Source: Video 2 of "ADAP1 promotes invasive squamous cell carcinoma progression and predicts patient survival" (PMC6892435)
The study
The authors study ADAP1, a GTPase-activating protein for the small GTPase ARF6, in squamous cell carcinoma, using mouse tumours, patient data and cultured cells. Here they use primary mouse keratinocytes carrying two lentiviral vectors: one with a doxycycline-inducible nuclear red fluorescent protein (NLS-mRFP), the other with the transactivator rtTA and doxycycline-inducible ADAP1 (apparently wild type; the caption says only ADAP1-overexpressing).

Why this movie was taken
It is the ADAP1-overexpressing condition; a companion movie shows control cells expressing NLS-mRFP without added ADAP1. Single panel: greyscale transmitted-light view of the cells with red overlay. Red nuclei (NLS-mRFP) mark cells in which the inducible system is on; the second vector was used at low dose (<1 per cell), so not every cell need be red. Red does not show ADAP1 itself. The printed clock runs from day 0, 0:00 to day 1, 11:50 over 431 frames, about 5 min apart. Field 1.70 x 1.27 mm; scale bar 300 µm.

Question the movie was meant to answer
What shapes do cells with raised ADAP1 take, and how, if at all, do they move over time?

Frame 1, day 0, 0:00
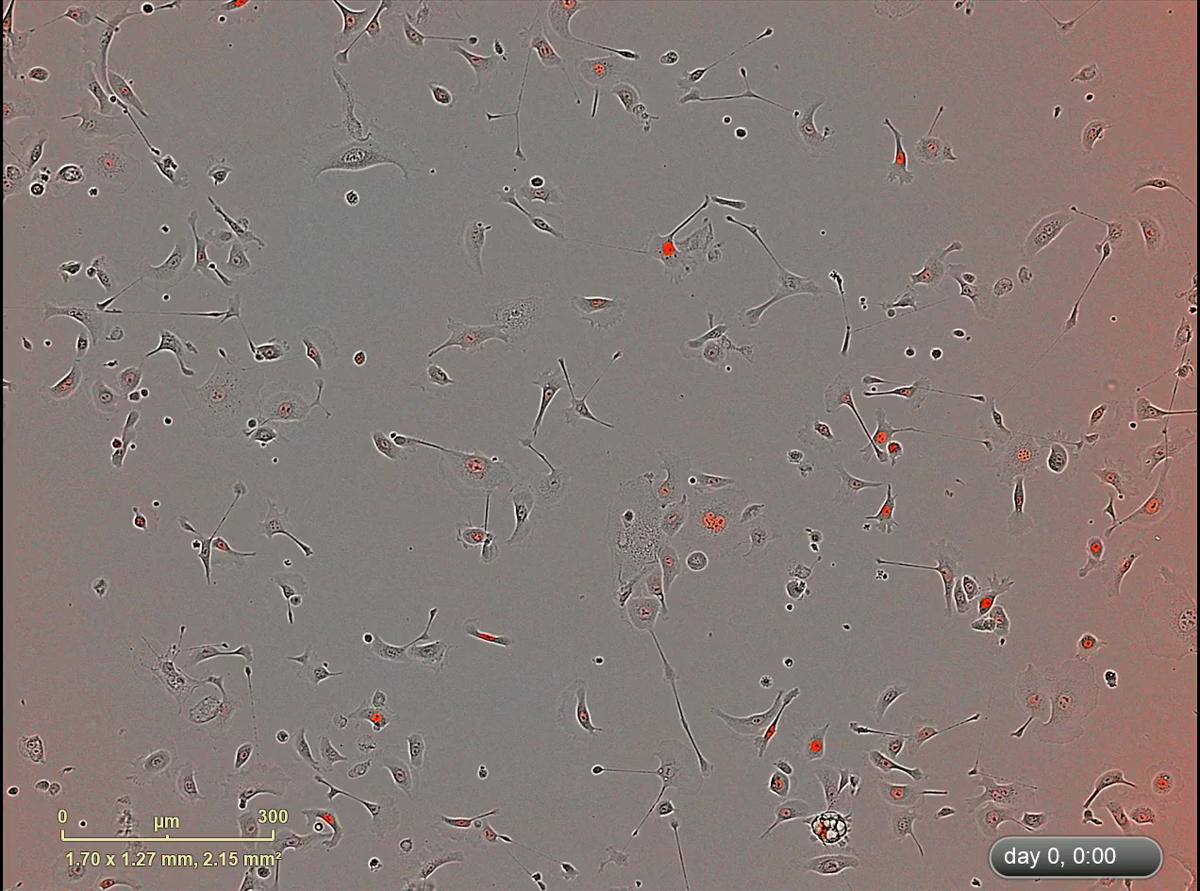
These are primary mouse keratinocytes, epithelial cells that normally spread, crawl on lamellipodia and, given enough calcium and neighbours, join into cohesive sheets. ARF6 helps control this behaviour: in its GTP-bound form it acts at the plasma membrane and endosomes, where it governs integrin and membrane recycling and cortical actin remodelling. ADAP1 speeds GTP hydrolysis on ARF6, so extra ADAP1 should shorten each active period and increase cycling or lower ARF6-GTP; which of these dominates here cannot be seen. The experiment asks how that changes cell shape and movement.

The induced state is already established, since NLS-mRFP fills many nuclei at very different intensities, so this is not a pre-induction baseline. mRFP reports induction, not ADAP1 dose, and the hazy signal at the field margins is background.

The cells are sparse and mostly single, with only small loose clusters. Many are strikingly polarised: a compact body extends one or two thin processes, some longer than 100 µm, often ending in a swollen or fanned tip. Others have broad lamellae, and some are rounded, either weakly attached or dying. Weakly labelled cells also carry long processes. These could be advancing protrusions or tails that failed to retract; only movement will tell.

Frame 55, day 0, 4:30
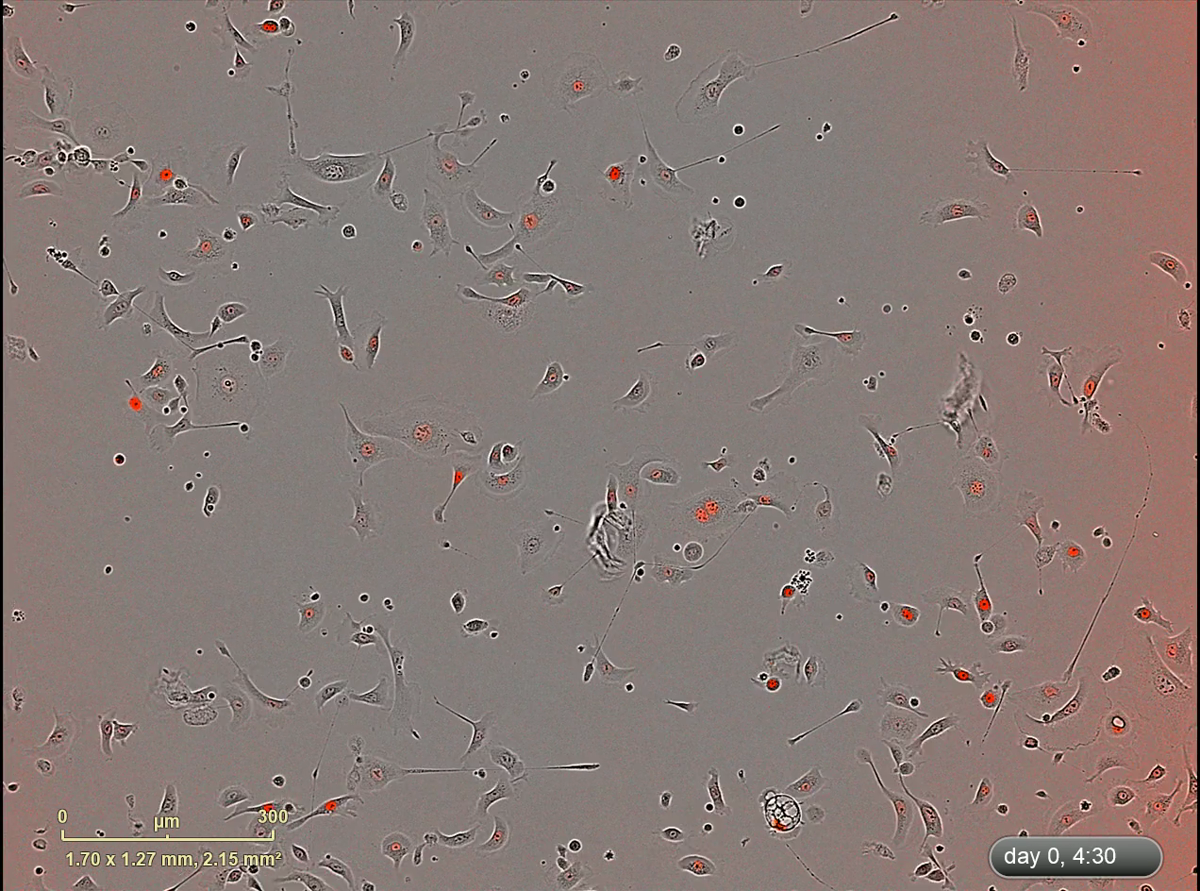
The keratinocytes are crawling fast and mostly alone, and many of the long processes now look like tails that release late. One brightly mRFP-labelled cell can probably be followed: it wanders with turns, covering at least 400 µm of path for roughly 130 µm net. It carries a long process early on and has a compact, spread shape by 4:30, so elongation is transient. Several elongated cells have a broad lamella opposite a thin, knob-ended process, and one beaded strand reaches about 400 µm. Rear adhesions probably hold while the front advances, stretching the tail until it retracts or snaps; isolated thin pieces may be severed tails. Altered ARF6-dependent integrin recycling could slow this release, but that is a guess without the control.

Motility is uneven: the large, flat cell with several nuclear lobes barely moves, whereas smaller cells come and go around it. Contacts remain brief, and no cohesive sheet forms.

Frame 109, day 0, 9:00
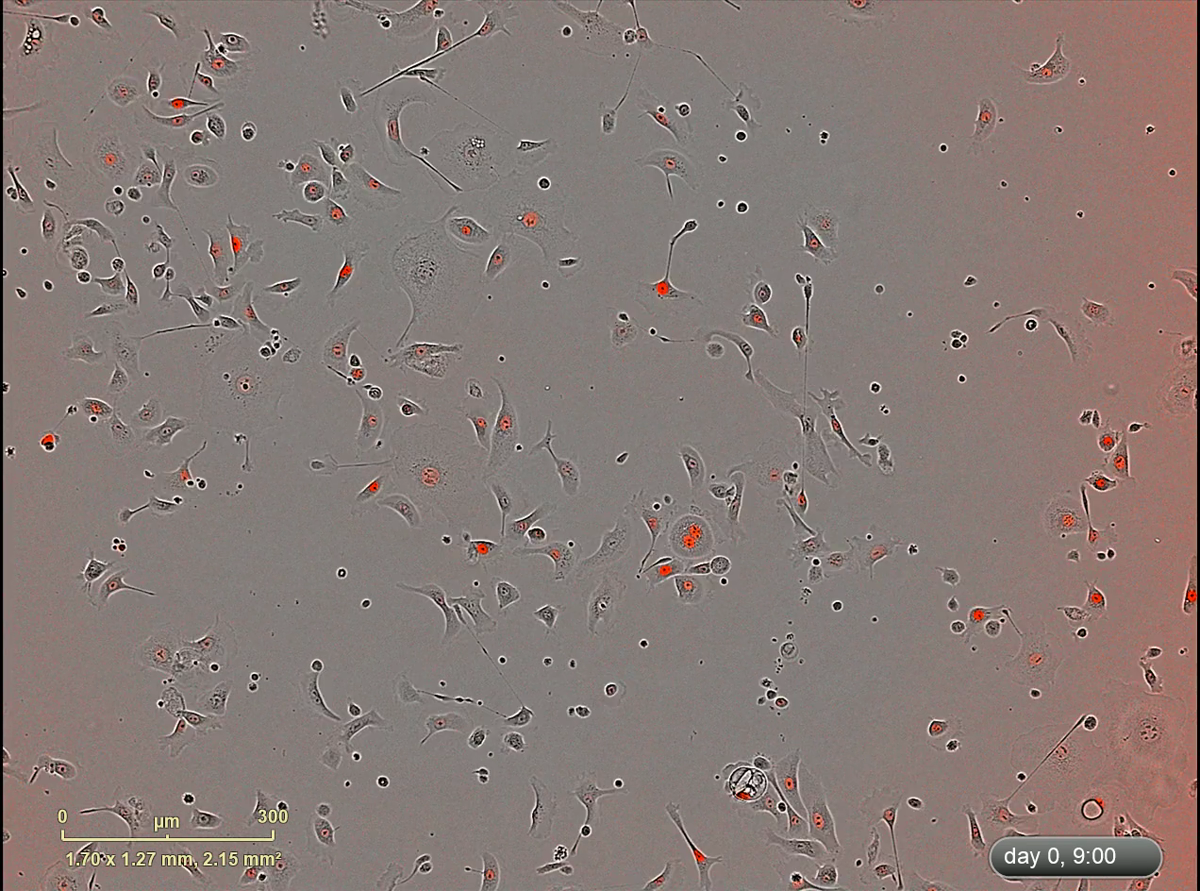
The probable same bright mRFP-positive cell followed earlier gives the clearest case yet that a long process is a trailing tail. Compact at 4:30, it turns several times, covering at least 400 µm of path for roughly 180 µm net. Between 8:15 and 9:00 it goes from two arms to one as its body advances about 70 µm behind a broad front, while a thin tail ends in a knob close to where the body had been. Forward traction thus outpaces rear detachment, so the same cell cycles between compact and elongated. The roughly 400 µm strand is mostly gone by 5:15, consistent with recoil or severing.

Speed still differs between cells. The cell with the lobed nucleus contracts into a rimmed disc by about 6:00, then alternates: it flattens and turns ragged around 6:35 to 7:05 and again near 8:20, with rimmed phases between and at 9:00. Tension or adhesion therefore seems to fluctuate over roughly an hour. Small refractile vacuoles appear beside its nuclei from about 6:20. It does not divide, so mitotic rounding is unlikely; it is probably polyploid or multinucleate. Smaller cells gather beside it, but the population remains scattered, without forming a sheet. ADAP1's contribution still needs the control.

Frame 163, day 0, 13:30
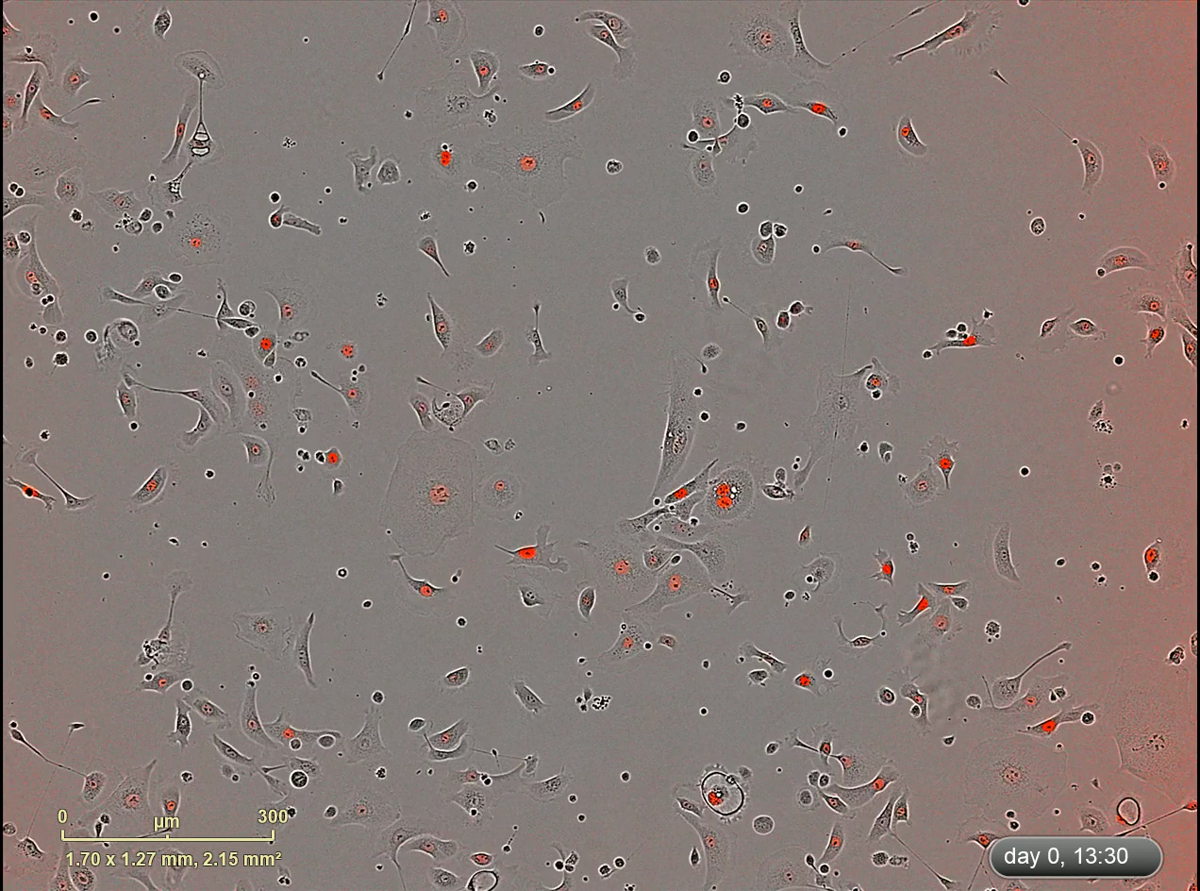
The keratinocytes keep crawling as single cells, and migration stays a property of individual cells rather than a group. The probable same bright mRFP-positive cell moves away from the knob of its 9:00 tail, which fits that process being the rear. It is shorter by 9:45, then follows a broad arc, covering at least 600 µm for roughly 330 µm net, so this run is straighter than its earlier ones. Persistent front protrusion with intermittent tail release would explain it.

Speed still falls with spreading: the very large, flat cells hold nearly the same place, probably because many adhesions share the load. The lobed-nucleus cell keeps alternating between contraction and spreading while shifting about 80 µm: it is a bright-rimmed disc around 11:15 to 11:35, regains a ragged lamellar fringe around 12:00 to 12:15, contracts again by 12:30 and then respreads. It remains undivided, further weakening mitotic rounding, and its vacuoles become larger and more obvious. Another labelled cell, near the lower edge of the field, was foamy with vacuoles from the start and by about 13:15 is mostly one large ring, probably through fusion, so vacuolation is not confined to one cell.

Cells collect and overlap beside the lobed cell, yet no cohesive sheet forms. Fresh tails elsewhere show that elongation keeps recurring; ADAP1's share remains untested here.

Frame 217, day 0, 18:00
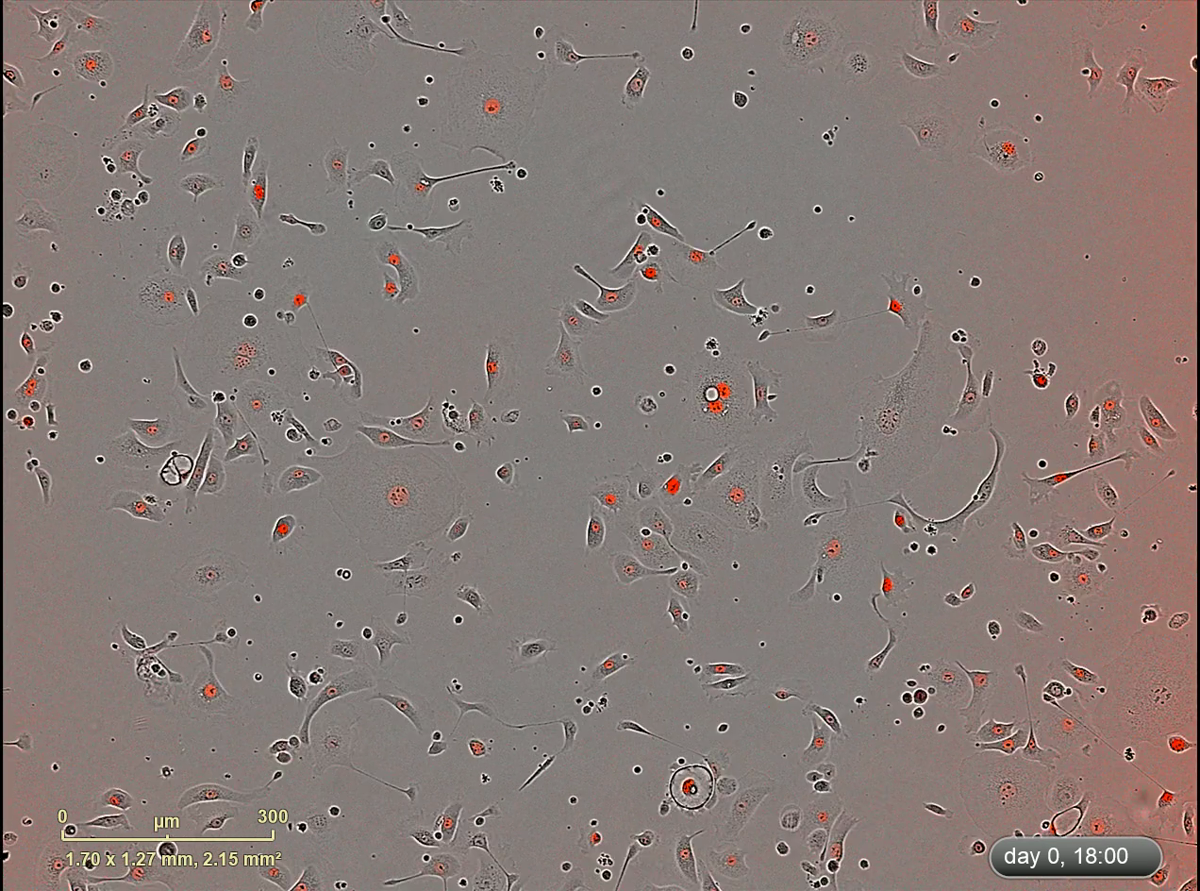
Spreading and crawling look only loosely linked in these keratinocytes. The multilobed cell moves about 130 µm, mainly between 15:00 and 16:30 while still compact and rimmed, then flattens into a broad lamella and almost stops. Lower adhesion may have freed it and new adhesions may have anchored it. Its vacuoles give way to one large refractile vacuole, perhaps by fusion, and it still does not divide.

My earlier link between large size and immobility was too broad: one huge cell beside it probably travels nearly 300 µm, shifting between elongated and flattened shapes, while another flat cell moves only about 50 µm. Polarity and adhesion turnover probably matter more than area.

These cells still proliferate. A weakly labelled cell below the central group is round by about 16:00 and cleaves at 16:30; its two daughters are already respreading and separating by 16:40. Rapid respreading restores crawling to both daughters rather than leaving an adherent pair.

Long tails and a curved, ribbon-like cell are present at 18:00. Flat cells crowd together at the centre but form no cohesive sheet.

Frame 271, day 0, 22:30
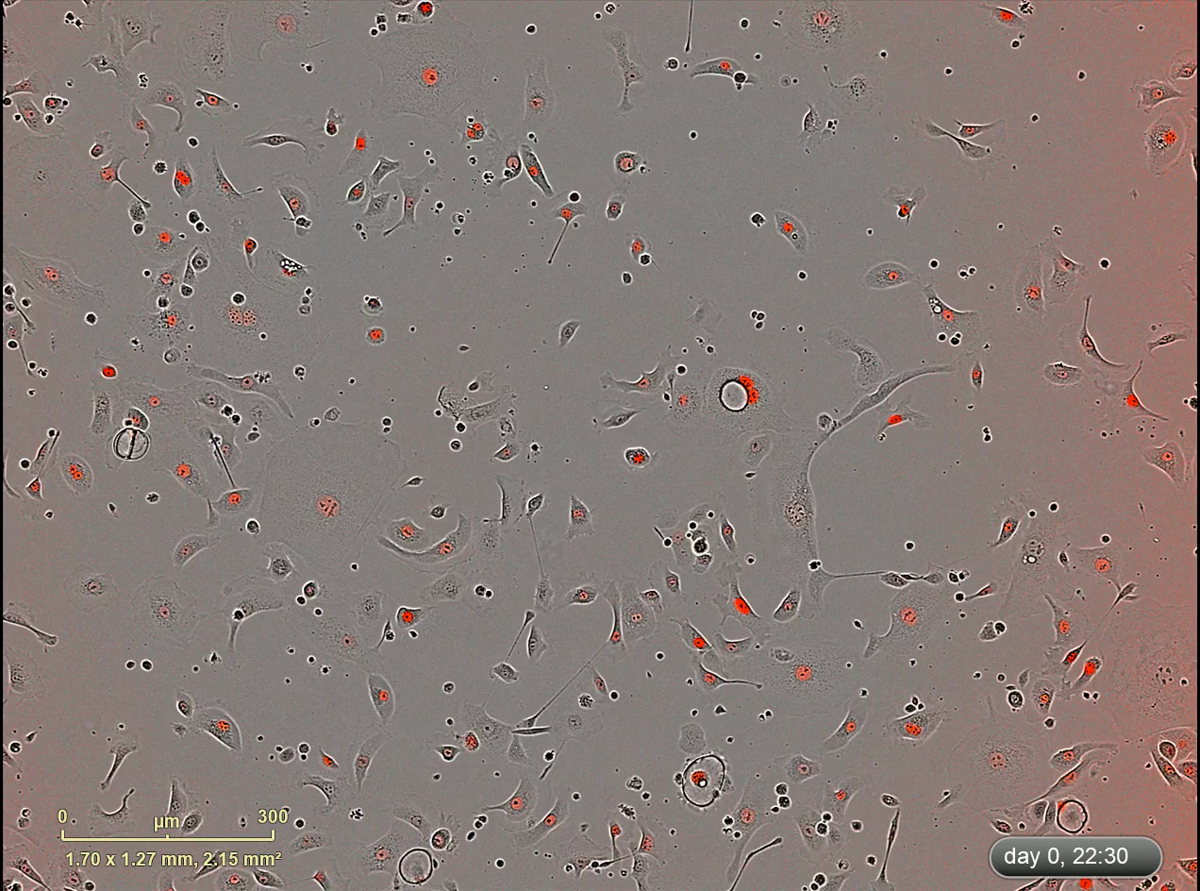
The huge, weakly labelled cell shows how these keratinocytes become crescents. Its body travels about 180 µm from 18:00 to 22:30, and from about 20:30 its rear edge opens into a smooth, deepening arc. Two corners stay anchored as the cell moves off; by 22:30 the lower one is drawn out beside a thin strand reaching a small cluster, and the upper one narrows to a strand that meets a ribbon-shaped neighbour. That ribbon is probably a separate cell. Such concave edges usually form when contractile actomyosin pulls on membrane held at a few adhesions, so slow rear release can make either tails or arcs. A neighbouring mRFP-positive flat cell forms a similar arc and then loses it, so the shape is reversible. Whether ADAP1 slows adhesion turnover still needs the control.

The central crowd loosens, and one of its flat cells moves about 270 µm away, arguing against stable junctions.

The multilobed cell stays spread and nearly stationary. Its vacuole roughly doubles in width, from about 20 to 40 µm, and presses the mRFP-labelled nuclei to one side, probably through fluid uptake or vesicle fusion. It still does not divide.

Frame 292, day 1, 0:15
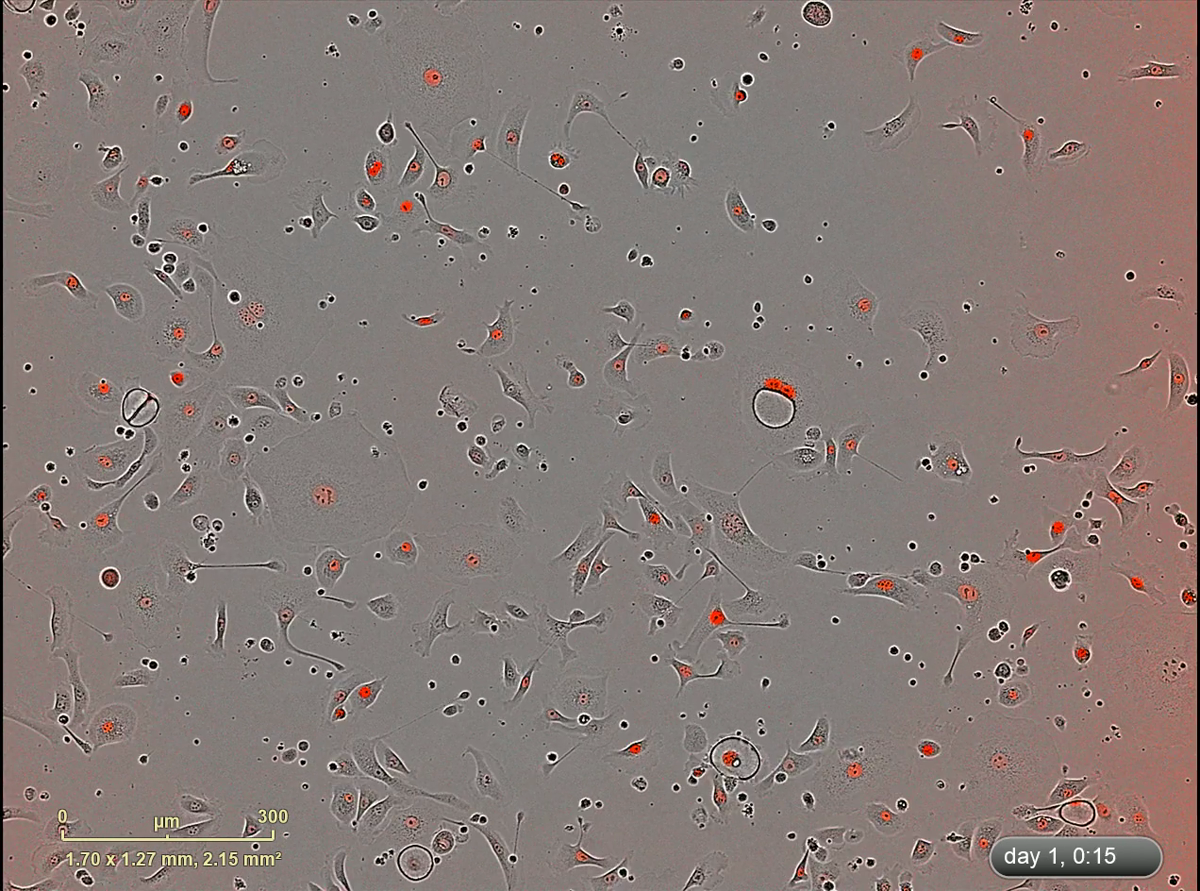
Two neighbouring keratinocytes show how rear release reshapes a migrating cell. An mRFP-positive flat cell becomes a crescent by 23:20, its concave edge facing backward, then loses its broad arms and trails a single long tail by day 1, 0:15, as its body advances about 90 µm. Uneven loosening of anchored corners under contractile tension could turn the arc into a tail. The huge, weakly labelled cell shifts about 85 µm away from its own arc; its upper arm narrows to a strand and shortens while the body spreads into a fan. The ribbon-shaped cell at the end of that arm moves off by about 23:20, leaving the strand behind.

The multilobed cell's vacuole widens further, from roughly 45 to 60 µm, squeezing the nuclei into a cap. Nearby, a vacuolated flat cell rounds between 23:20 and 23:40 and stays undivided by 0:15; mitosis or death could explain it. Cells bunch again centrally but keep separate outlines, so crowding still produces no sheet.

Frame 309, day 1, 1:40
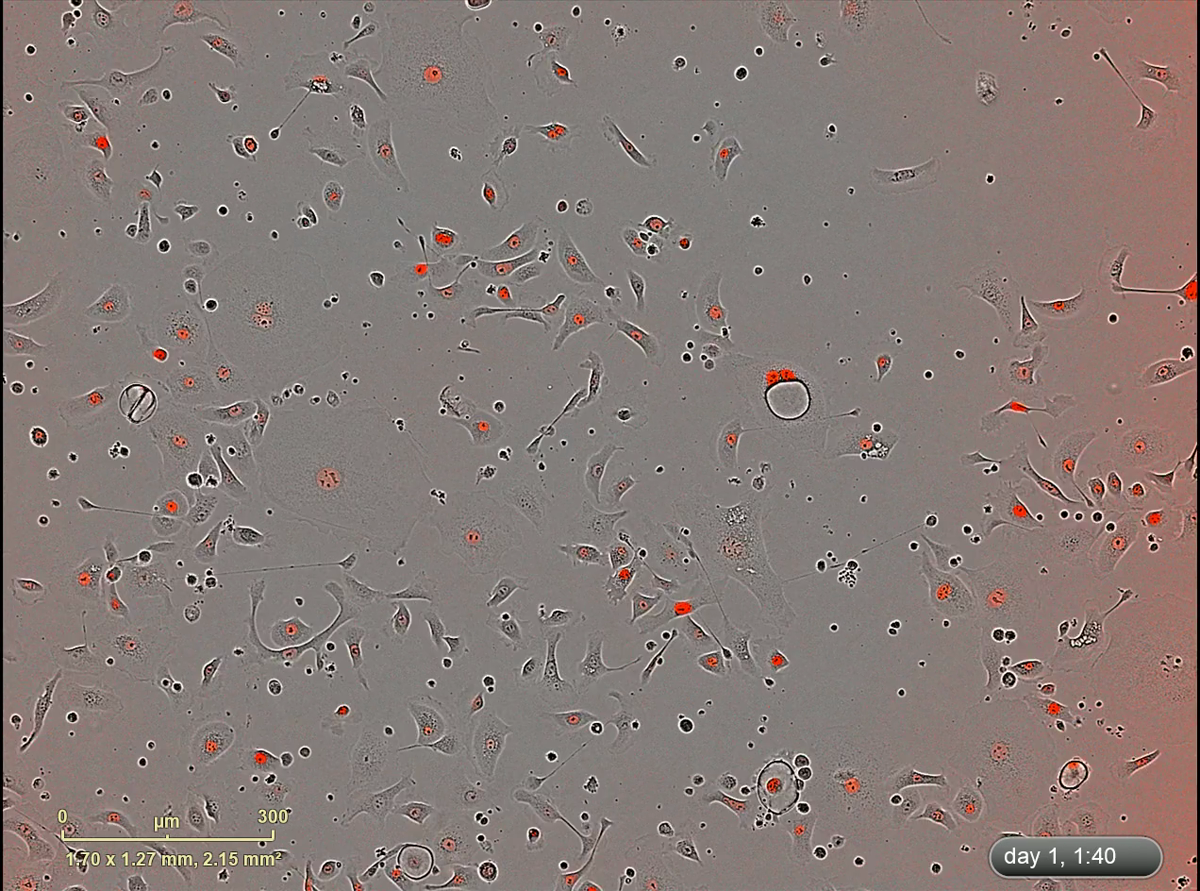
A rounded, vacuolated keratinocyte shows that rounding here can be reversible. Probably the cell I noted at 0:15, it spreads without dividing by 0:45, bends into a crescent by about 1:00, then narrows into an elongated, still-vacuolated body. That argues against mitosis or completed death and favours temporary loss and rebuilding of adhesions.

Another mRFP-positive cell gives a clean view of tail stretching: from about 1:10 to 1:40 its body moves roughly 85 µm while the knobbed tip lags, swinging only about 35 µm sideways, so the distance from nucleus to tip about doubles, to some 180 µm. Rear adhesions that hold, or slip only slowly, under forward traction would explain this.

The huge, weakly labelled cell spreads widely with little net travel, and takes on another cell's contents or the cell itself. A granular, increasingly vesicle-filled cell crawls from beside the multilobed cell onto its lamella; from about 1:20 that cell's outline is lost and only its packed vesicles remain visible near the huge cell's nucleus, with nothing emerging on the far side. Engulfment is likely, though fusion or a hidden, overlapping cell is possible. The multilobed cell's vacuole stays near 60 µm, its swelling slowed or paused. Still no sheet forms; ADAP1's contribution remains unresolved.

